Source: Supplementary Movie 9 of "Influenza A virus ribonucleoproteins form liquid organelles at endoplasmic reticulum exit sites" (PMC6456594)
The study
The authors use live imaging of human lung epithelial cells (A549) infected with influenza A virus (strain PR8) to study the cytosolic spots where viral ribonucleoproteins (vRNPs: viral RNA, polymerase and nucleoprotein NP) accumulate, called viral inclusions, and to test their physical properties.

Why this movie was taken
It is part of a set testing whether the behaviour of viral inclusions depends on the cytoskeleton; companion movies show the solvent DMSO and the microtubule drug nocodazole. Here cells were transfected with GFP-NP, co-infected with PR8 (MOI 10), given 1 µM latrunculin A, which depolymerizes actin, at 8 h post-infection, and imaged at 10 h (movie description; the figure legend gives MOI 5, drug at 4 h and 16 h infection). Single panel, greyscale: the signal is GFP-NP, which is incorporated into vRNPs. One representative cell, one frame every 2.0 s for 5 min; the printed clock runs from 00:00 to 05:00 (min:s). Scale bar 10 µm.

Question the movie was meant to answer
How do GFP-NP inclusions move, change shape and interact with one another when actin is depolymerized?

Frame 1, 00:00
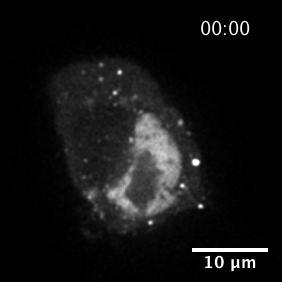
This A549 cell is packaging the influenza genome into vRNPs, in which NP coats viral RNA bound to the polymerase. In infected cells generally, vRNPs assemble in the nucleus, are exported, and associate with Rab11 membranes on their way to the plasma membrane. They concentrate in cytosolic inclusions, thought to bring the eight genome segments together before budding. Actin could move inclusions, pen them in or hold them apart. Latrunculin A sequesters actin monomers so that filaments disassemble, and the movie asks whether inclusions still travel, deform, fuse or split without them.

Export is probably under way: GFP-NP occupies compact cytosolic inclusions, although the diffuse cytosolic pool may partly be newly translated NP that has not yet joined a vRNP. Most inclusions are small, but one near the cell margin is about 1 µm across and round, as surface tension would make a liquid droplet, although a single frame cannot establish fluidity. Fainter, irregular clusters lie at the opposite edge. The large mottled GFP-NP mass is probably nucleoplasm around an NP-poor region, perhaps a nucleolus; without a DNA marker, dense perinuclear NP beside a darker nucleus remains possible. The cell's blunt, compact outline fits actin loss, but F-actin is unlabelled, so depolymerization is inferred from the treatment.

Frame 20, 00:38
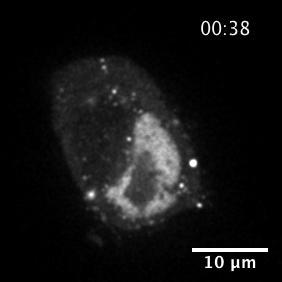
Inclusions still move and change neighbours under latrunculin, so an intact actin network does not seem to be required for either, assuming the drug worked. At the blunt end of the cell, a pair of small inclusions narrows its spacing from about 2 to 1 µm without merging, while a brighter neighbour drifts away and then disappears after 00:26. Thermal jiggling or microtubule motors could drive this; in other work Rab11 vesicles travel on microtubules.

Larger bodies are less mobile. The 1 µm inclusion stays round and shifts only about 0.4 µm, partly with slight whole-cell drift. At the opposite margin, the diffuse GFP-NP cluster sharpens, unevenly, into a compact bright inclusion. vRNP material may be coalescing there, but an inclusion rising into focus would look the same. Focus could equally explain the dimming inclusion beneath the NP-rich mass. Faint puncta now surround another inclusion, though no clear fusion or fission is resolved. The NP-rich mass itself barely changes.

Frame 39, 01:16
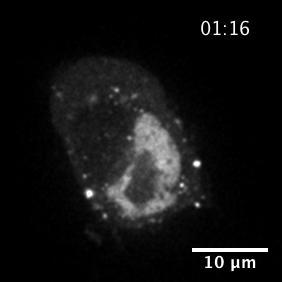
Close contact between inclusions does not commit them to fusion. The small pair at the blunt end of the cell, which had drawn to within about 1 µm, separates again: one inclusion stays near the tip while the other slides sideways, reaching roughly 2 µm away by 00:50. Both then fade from view, probably by leaving the focal plane. The earlier approach therefore looks like a transient encounter. Thermal motion or microtubule motors remain plausible drivers.

The inclusion that sharpened at the opposite margin stays compact and round, and brightens. That is compatible with vRNPs consolidating into a droplet, though better focus still cannot be excluded. The large inclusion edges outward by about 0.5 µm and ends slightly flattened, too small a change to call deformation. Beside the NP-rich mass, faint puncta rearrange around a brighter inclusion without visibly being absorbed; they may be membrane-associated vRNPs held nearby, or simply too far apart to coalesce.

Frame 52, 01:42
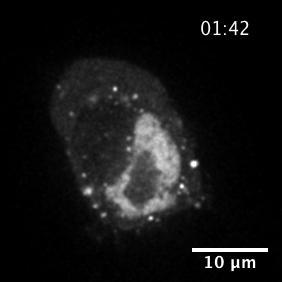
Inclusions continue to appear, fade and change neighbours under latrunculin, and the best-placed new pair does not fuse. Against the inner side of the NP-rich mass's broad arm, a second small inclusion appears by 01:24 about 1.5 µm from an existing one. Both hold that spacing through 01:42. Its sudden arrival, with no stretched intermediate, suggests entry into the focal plane more than fission. Being near each other without touching may simply leave them no chance to coalesce.

The inclusion that sharpened earlier beside the thin arm now dims and blurs, mostly between 01:30 and 01:36. This weakens the coalescence reading: vertical movement probably explains both changes, although loss of vRNPs cannot be excluded. The opposite large inclusion stays compact and bright, returning about 0.4 µm inward, so its earlier outward shift was not sustained transport.

Toward the blunt end, an irregular inclusion becomes a compact, round spot by 01:34. A faint partner may have merged and relaxed under surface tension, but contact is unresolved.

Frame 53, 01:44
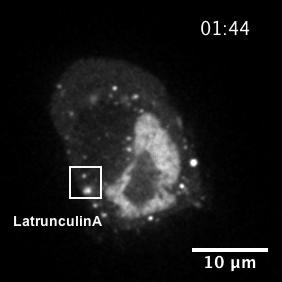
Over these two seconds the inclusions essentially hold their positions, with no fusion, fission or directed run. The authors now mark a pair at the cell margin beside the thin arm of the NP-rich mass: a small round inclusion and a larger, brighter one, probably the body that sharpened and later dimmed. Their spacing is about 2 µm, and its slight decrease since 01:42 is no more than ordinary jitter.

The larger inclusion has a bright core with a dimmer shoulder. It could be vRNP material that has not rounded up, a second inclusion pressed against it, or overlap of bodies at different depths. If these inclusions are liquid, contact should let their vRNPs merge and surface tension round the product; if they are gel-like or held by membrane, they could touch and stay distinct. Under latrunculin, this pair can test whether that outcome needs actin filaments, but so far they have not met.

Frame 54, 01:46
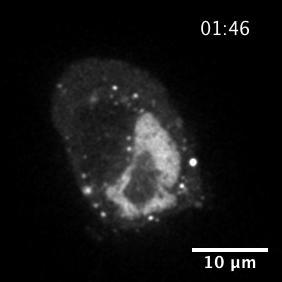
The marked pair has not begun to fuse. The small inclusion and its larger neighbour remain about 2 µm apart, with no bridge of GFP-NP between them, so surface tension has had no contact on which to act. The larger body's shoulder is less distinct, leaving a rounder core in a dim halo. Liquid-like rounding is possible, but a slight focus change could do the same in two seconds, so this is not yet evidence of relaxation.

Further along the same margin, two small inclusions sit slightly closer, at roughly 1.5 µm, and one brightens. The shift of about 0.2 µm fits local jiggling, and the brightening is probably movement in depth. Meanwhile, a faint punctum near the blunt end drops out of view, again without a visible merger. Latrunculin-treated inclusions therefore keep fluctuating locally, but these two seconds show no directed transport and do not test whether contact leads to coalescence.

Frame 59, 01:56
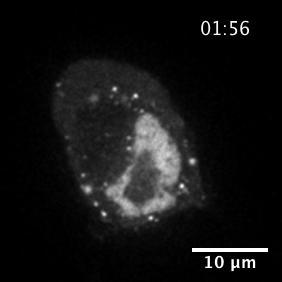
The larger marked inclusion may be starting to divide under latrunculin. From 01:48 it stretches toward the cell margin, and by 01:52 the extension shows as a separate lobe of GFP-NP about 0.9 µm from the core, still joined to it at 01:56. Its earlier rounding was therefore not lasting relaxation. A liquid inclusion budding off vRNP material would look like this, but so would a second, fainter body coming into view beside a core that is slowly dimming. The small marked neighbour takes no part and stays about 2 µm away.

Further along that margin, the outer of two inclusions lengthens by 01:48 and keeps a short tail at 01:56. It could be deforming, or a faint vRNP body could be touching it, but no separate product emerges. The pair as a whole comes no closer, staying 1.5 to 1.7 µm apart.

The large inclusion on the opposite side keeps its place but dims, most sharply after 01:54, leaving a smaller core in a soft halo. With no daughter inclusion visible, drift out of focus is more plausible than fission, although vRNP loss cannot be excluded. The inclusions flanking the broad arm's inner edge hold their spacing of about 1.5 µm.

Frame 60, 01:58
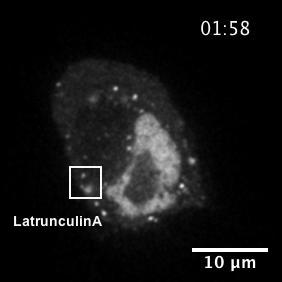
The lobe on the larger marked inclusion now stands out as a small punctum at the cell-margin side, about 0.9 µm from the core and still joined to it by faint GFP-NP. It was already a distinct lobe by 01:52, while the core was bright, so it is probably a real body and not something created by the core's sudden dimming, which merely unmasks it further. Early fission, incomplete fusion and two bodies simply held in close contact all fit, because over these two seconds the spacing barely changes and the punctum does not brighten.

The core's dimming probably reflects movement in depth rather than vRNP release, since the large inclusion on the opposite side and the NP-rich mass also dim slightly. The separate small inclusion in the marked area remains about 2 µm from the core, so the two still have not met. Without actin filaments, inclusions can apparently stay closely apposed for seconds, but whether they exchange vRNPs is unresolved.

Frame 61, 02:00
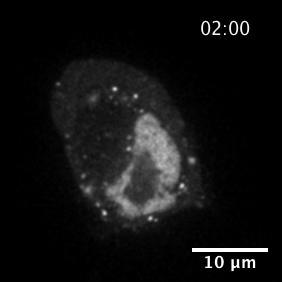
The inclusions barely change over these two seconds, and the authors' marking ends without the small inclusion and its larger neighbour meeting: they are still about 2 µm apart. The event they were following may instead have been the shoulder of the larger body resolving into a punctum, so my earlier focus on the wider pair was perhaps misplaced.

That punctum persists at the cell margin, still about 0.9 µm from the core and joined to it by faint GFP-NP. Its persistence favours a real second body, but it neither pulls free nor is absorbed. It could be a stalled or slow fission, or two vRNP bodies tethered by shared membrane, as Rab11 vesicles might provide. Overlap in depth is also possible.

Further along the margin, the other two inclusions sit about 1.4 µm apart, slightly closer than before but within their usual jitter. Under latrunculin, inclusions therefore stay dynamic but local, and liquid-like fusion remains unshown here.

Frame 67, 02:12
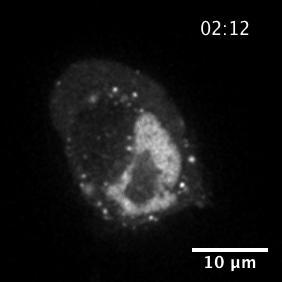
Latrunculin-treated inclusions keep jostling locally, and the large one shows that brightness here does not track vRNP content. It is bright and compact at 02:02 to 02:04, dims and softens by 02:08, then sharpens again by 02:12, while moving hardly at all. Losing and regaining vRNPs in place within seconds is unlikely, so movement in depth best explains this and its earlier dimming.

Beside the thin arm of the NP-rich mass, the marginal punctum brightens slightly while the neighbouring core blurs further, and their spacing creeps from about 0.95 to 1.05 µm. Opposite changes in sharpness suggest two bodies at different depths, although a slow separation, or a tether between them, would also fit. The punctum meanwhile drifts nearer the small round inclusion, from about 1.4 to 1.2 µm.

Further along that margin, the outer inclusion dims while a faint punctum shows beside it, probably the source of its earlier tail. Faint puncta around the bright inclusion near the broad arm also persist without being absorbed. Contact, exchange and fusion all remain unshown.

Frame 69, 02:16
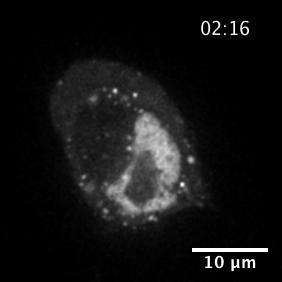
The small marginal inclusion now looks like an independent body rather than a piece held to the blurred one beside it. It continues toward the small round inclusion, narrowing that gap from about 1.2 to 1.0 µm, while its spacing from the blurred body grows from about 1.05 to 1.2 µm. The authors mark this trio again at 02:14, so they may be following a punctum that leaves one inclusion and approaches another. The drift extends the trend since 01:52, when the punctum first separated, and so fits a slow fission; but each step barely exceeds the jitter, the blurred body's centre is uncertain, and no stretching neck of GFP-NP appears. The round inclusion is slightly elongated by 02:16, without visible contact that could explain it.

The blurred body keeps fading, as does one of the two inclusions further along the margin, and the large inclusion across the cell brightens at 02:14 and softens again by 02:16. With no merger at any of these sites, movement in depth remains likelier than vRNP loss. Under latrunculin, inclusions still shift their spacing, but only over short distances here.

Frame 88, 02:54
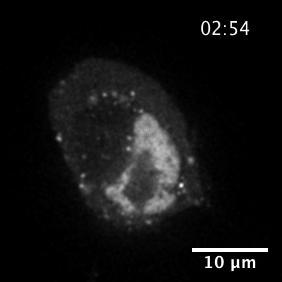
Over 38 s without an intact actin network, assuming the drug worked, the inclusions still approach and part. Beside the thin arm, the marginal punctum comes within about 0.95 µm of the small round inclusion at 02:20 to 02:22, then separates again to about 1.3 µm, so that approach ends without contact. The punctum meanwhile brightens by more than half, as the blurred body next to it fades and spreads. Passage of vRNPs from one to the other could do this, but two bodies at different depths, one entering focus as the other leaves, is simpler.

Below the NP-rich mass, two inclusions about 0.65 µm apart at 02:16 become one spot, but probably not by fusion. The fainter one dims in place from about 02:30 and is lost by about 02:46, with no merging neck and no lasting gain by its partner. The mass's rim thins there into a gap as nearby inclusions fade, suggesting that this region moves in depth.

Higher up, a bilobed inclusion brightens at the cell edge from 02:42, perhaps two apposed vRNP bodies. The large inclusion nearly vanishes by 02:36, then partly recovers, again pointing to focus. Puncta near the bright inclusion remain unabsorbed.

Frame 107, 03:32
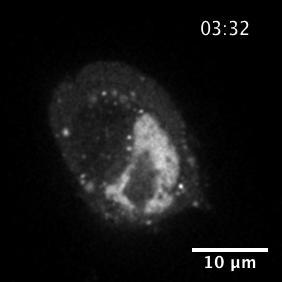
The inclusion at the cell edge gives the clearest sign yet of liquid-like behaviour under latrunculin. Bilobed at 02:54, it is bright and round by 03:00 to 03:06. Two apposed vRNP bodies may have fused and relaxed under surface tension, but the merger itself is unresolved and the strong brightening suggests a shift into focus. It moves about 1 µm inward, mostly by 03:06, then dims by 03:20 and partly returns. Microtubule motors or local cytoplasmic flow could move it. A faint punctum remains at the margin, so a split cannot be excluded.

Beside the thin arm, the marginal punctum again approaches the small round inclusion, from about 1.4 to 0.8 µm, mainly after 03:20. Both stay distinct.

The pair near the broad arm and the arc of inclusions around the NP-poor region largely hold their positions, suggesting tethering or crowding that does not need intact actin. The blunt end becomes notched, perhaps because its cortex is weakened.

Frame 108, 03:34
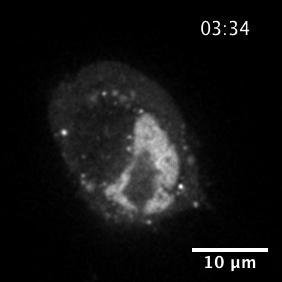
The cell-edge inclusion turns brighter and rounder and shifts about 0.2 µm back toward the margin. That step is no larger than it often makes between frames, so it shows jostling, perhaps on a tether near the cortex, and not a reversal of directed transport. Microtubule motors or Brownian motion could drive it without actin filaments. Recovery of a round shape within two seconds would suit a liquid droplet, but the simultaneous brightening means a return to focus could produce the same change. The faint punctum at the margin stays separate.

Beside the thin arm, the small round inclusion and marginal punctum remain distinct at 0.8 to 0.9 µm, so their approach has stalled short of fusion. The round one loses its slight elongation, too small a change to call relaxation. The pair by the broad arm dims but keeps its spacing of about 1.5 µm. A darker cleft sharpens in the lower part of the NP-rich mass, probably through a shift in depth.

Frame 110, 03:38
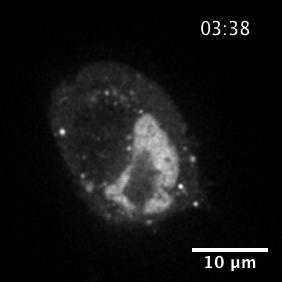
The marginal punctum beside the thin arm disappears into a faint streak of GFP-NP next to its larger, blurred neighbour. This is the site the authors mark at 03:36, and fusion under latrunculin is one reading: a liquid-like inclusion could be drawing in a smaller one. The punctum, however, fades where it stands, staying about 1.0 to 1.1 µm from the body's centre without moving toward it, and the body does not round up. The body is meanwhile becoming more compact, so the pair seems to be trading places in focus, the punctum leaving the plane as the body enters it. That is the reverse of what happened after 01:56, and it favours two bodies at different depths. The small round inclusion stays apart, so the punctum's long approach to it ended without fusion.

The cell-edge inclusion shifts another 0.2 µm toward the margin and stays bright and round, its faint marginal neighbour still separate. Across the cell, a blurred inclusion sharpens abruptly by 03:38 with no visible merger, most likely moving into focus. Any coalescence here would not require intact actin, if the drug worked.

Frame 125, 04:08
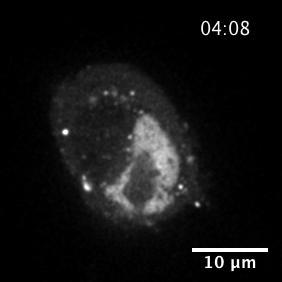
The larger inclusion beside the thin arm of the NP-rich mass now appears to make contact with its small round neighbour, the clearest possible fusion so far under latrunculin. Their centres close from about 1.8 to 1.4 µm. From 03:56 the gap between them begins to fill with GFP-NP, where the marginal punctum had faded, and by 04:08 the larger body has lengthened toward the small one with signal continuous between them. A liquid could bridge like this before surface tension pulls the pair into one droplet. Both lobes remain distinct, however, and two membrane-tethered vRNP bodies, or the punctum returning to focus between them, would look similar at this resolution.

The larger body roughly doubles in brightness from about 03:50, far more than its small neighbours could supply, so it is probably moving into focus. It has not rounded up, so the possible absorption of the marginal punctum remains unconfirmed.

The cell-edge inclusion dims at 03:44–03:48, recovers by 03:50 and stays round, shifting only 0.2–0.5 µm: movement in depth without sustained transport. The pair by the broad arm stays apart. If the drug worked, inclusions can approach and probably touch without intact actin.

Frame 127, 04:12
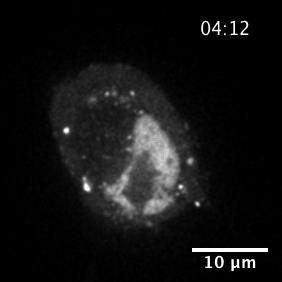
The larger inclusion beside the thin arm and its small neighbour stay joined, so the contact seen at 04:08 was not a single-frame overlap. The authors mark this site at 04:10. By 04:12 the pair is pear-shaped: GFP-NP runs from the bright body into a tapered tip. The centres draw only about 0.1 µm closer, which is within jitter, and the small lobe is still recognizable.

A slowly fusing liquid could look like this, with viscosity or a membrane coat delaying surface tension from rounding the product. Two vRNP bodies tethered through Rab11 membranes, their contents unmixed, would fit as well. Four seconds is too short to separate these, and the final test is whether the tip is absorbed or pulls away again. If latrunculin worked, lasting apposition at least does not need intact actin.

Elsewhere, the cell-edge inclusion shifts about 0.2 µm inward and stays round. On the opposite margin, a blurred inclusion sharpens without visible merger, probably entering focus.

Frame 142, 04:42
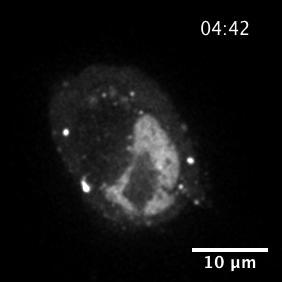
The joined inclusions beside the thin arm have neither separated cleanly nor become one droplet, so their fusion under latrunculin remains incomplete at best. The junction first loosens: by 04:22 the bright body is rounder, and the small lobe has dimmed and sits farther out, from about 1.35 to 1.65 µm. From 04:28 GFP-NP bridges them again, but in a new way. A side lobe on the body's cell-margin flank, about 0.8 µm from its centre, more than doubles in brightness by 04:42 and makes the body elongated, with the small inclusion still faintly visible beyond the lobe's tip.

The small inclusion keeps its brightness after 04:20, so its vRNPs are not visibly entering the body. The side lobe could be the body deforming, or another vRNP body at the place where the marginal punctum faded. In infected cells without a hardening drug, fusing inclusions rounded up in about 6 s (PMC10154025); this assembly stays unrounded far longer, which favours tethering, perhaps by Rab11 membranes, or pulling along microtubules over simple droplet fusion. Rotation of an asymmetric group could also contribute.

The inclusion across the cell brightens in place without a visible merger, and the cell-edge one dims at 04:16 but recovers by 04:18; movement in depth explains both. The pair by the broad arm stays apart.

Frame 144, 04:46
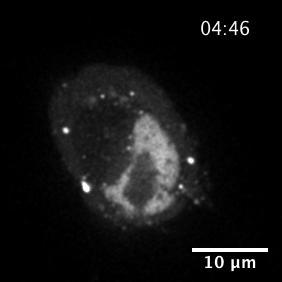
The joined inclusions beside the thin arm of the NP-rich mass rearrange again under latrunculin. At 04:44, when the authors mark the site, the thin tail has become a broader, blunt extension continuous with the bright body, and the small inclusion lies only about 1.2 µm from the body's centre. By 04:46 the body is a shorter teardrop, and the small inclusion is again a faint punctum just beyond its tip, about 1.45 µm away.

A liquid could do this if a tail thinned and broke, with surface tension drawing most of the vRNP material back. No breaking neck is resolved, however, and the punctum is no brighter or dimmer than the small inclusion was before, so it is probably that same body briefly touching and parting, not a fresh remnant. The body also keeps its pointed end, so complete relaxation is not shown. This alternation of joining and loosening makes one-way fusion less likely than repeated contact or partial exchange. If the drug worked, such shape changes within seconds do not need intact actin.

The cell-edge inclusion stays round and moves only about 0.2 µm; other inclusions merely jitter.

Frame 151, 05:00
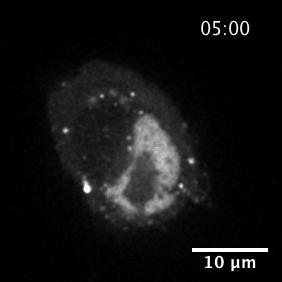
The joined inclusions beside the thin arm end the movie as one rounded GFP-NP body with a narrow extension, so complete fusion is never shown under latrunculin. The teardrop persists until about 04:52. The main body then rounds by 04:56 to 04:58, as surface tension would make a liquid do, while its side lobe dims slightly and swings into line as a thin neck pointing toward the faint punctum. That punctum stays separate and unchanged in brightness, moving from about 1.45 to 1.6 µm from the body's centre. Partial exchange or a membrane tether, perhaps Rab11-based, remains plausible; an overlapping second inclusion could also produce the neck.

The cell-edge inclusion lengthens briefly at 04:56 to 04:58, then dims and shrinks, without a resolved daughter. The inclusion across the cell dims too, so movement in depth is likelier than vRNP loss. The pair by the broad arm keeps its roughly 1.5 µm spacing.

If the drug worked, inclusions can jostle, touch and change shape without intact actin, mostly locally. Whether actin normally alters these rates needs the DMSO comparison.

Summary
In influenza-infected cells, vRNPs assemble in the nucleus, enter the cytosol and associate with Rab11 membranes; they gather in inclusions thought to help bring the eight genome segments together. Here GFP-NP fills a diffuse cytosolic pool, compact inclusions and a large NP-rich mass whose identity is uncertain. Under latrunculin A, inclusions remained dynamic but mostly local for five minutes. They jostled, approached and parted (a pair at the blunt end by 00:50; the marginal punctum and its round neighbour by 02:54). The cell-edge inclusion rounded and moved about 1 µm inward by 03:06, then only jittered. Beside the thin arm of the NP-rich mass, a punctum emerged from the flank of a larger inclusion from 01:48 and drew away to about 1.2 µm by 02:16, then faded in place beside it at 03:34–03:38. That inclusion joined a small neighbour at 04:08, loosened by 04:22, rejoined by 04:28 through a brightening side lobe and ended at 05:00 as a bright rounded body with a narrow extension, the neighbour still separate. Many brightness changes probably reflect movement in depth.

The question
The movie answers this partly. With actin presumably depolymerized, inclusions move mainly by short, reversible displacements, typically 0.1–0.15 µm in 10 s. Inclusions in the DMSO companion cell moved about as far (0.11 µm), and in the nocodazole cell less (0.07 µm). This fits other work in which microtubule loss reduces inclusion motility (PMC10695400), but it rests on one cell per condition. Some inclusions lengthen, become teardrop-shaped or round up within seconds (04:42–04:58). The movie description presents the marked site as fusion and fission; the best candidates are a fission at 01:48–02:16 and contact at 04:08–05:00. These behaviours fit liquid-like inclusions that do not need intact actin. Complete fusion followed by rounding is never resolved, nor is a clean fission: the punctum brightens as its larger neighbour blurs and fades as it sharpens, as two bodies at different depths would. The movie has no F-actin label to confirm the drug's effect and shows one cell in what appears to be a single focal plane.

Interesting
1. Two inclusions against the broad arm of the NP-rich mass keep about 1.5 µm spacing (1.4–1.75 µm) from 01:24 to 05:00 while others wander. They may be tethered to a membrane or microtubules. I am fairly sure of the spacing, unsure of the cause. Tracking with Rab11, ER and microtubule markers, with and without nocodazole, would test it.

2. The joined bodies beside the thin arm loosen and reconnect (04:08–05:00) without forming one round droplet, whereas fusing inclusions elsewhere rounded in about 6 s (PMC10154025). The small neighbour also keeps its brightness. This points to a membrane link or repeated touching, or to high viscosity or partial exchange. Confidence is moderate for repeated apposition, low for exchange. Fast volumetric imaging with photoconvertible NP, plus correlative electron microscopy, could distinguish these.

3. The NP-rich mass encloses one NP-poor region and borders a larger one lined by inclusions. If the larger is the nucleus, the mass could be perinuclear NP accumulation; otherwise it may be nucleoplasm. I cannot decide. A DNA stain, a nuclear-envelope marker and a nucleolar marker would.

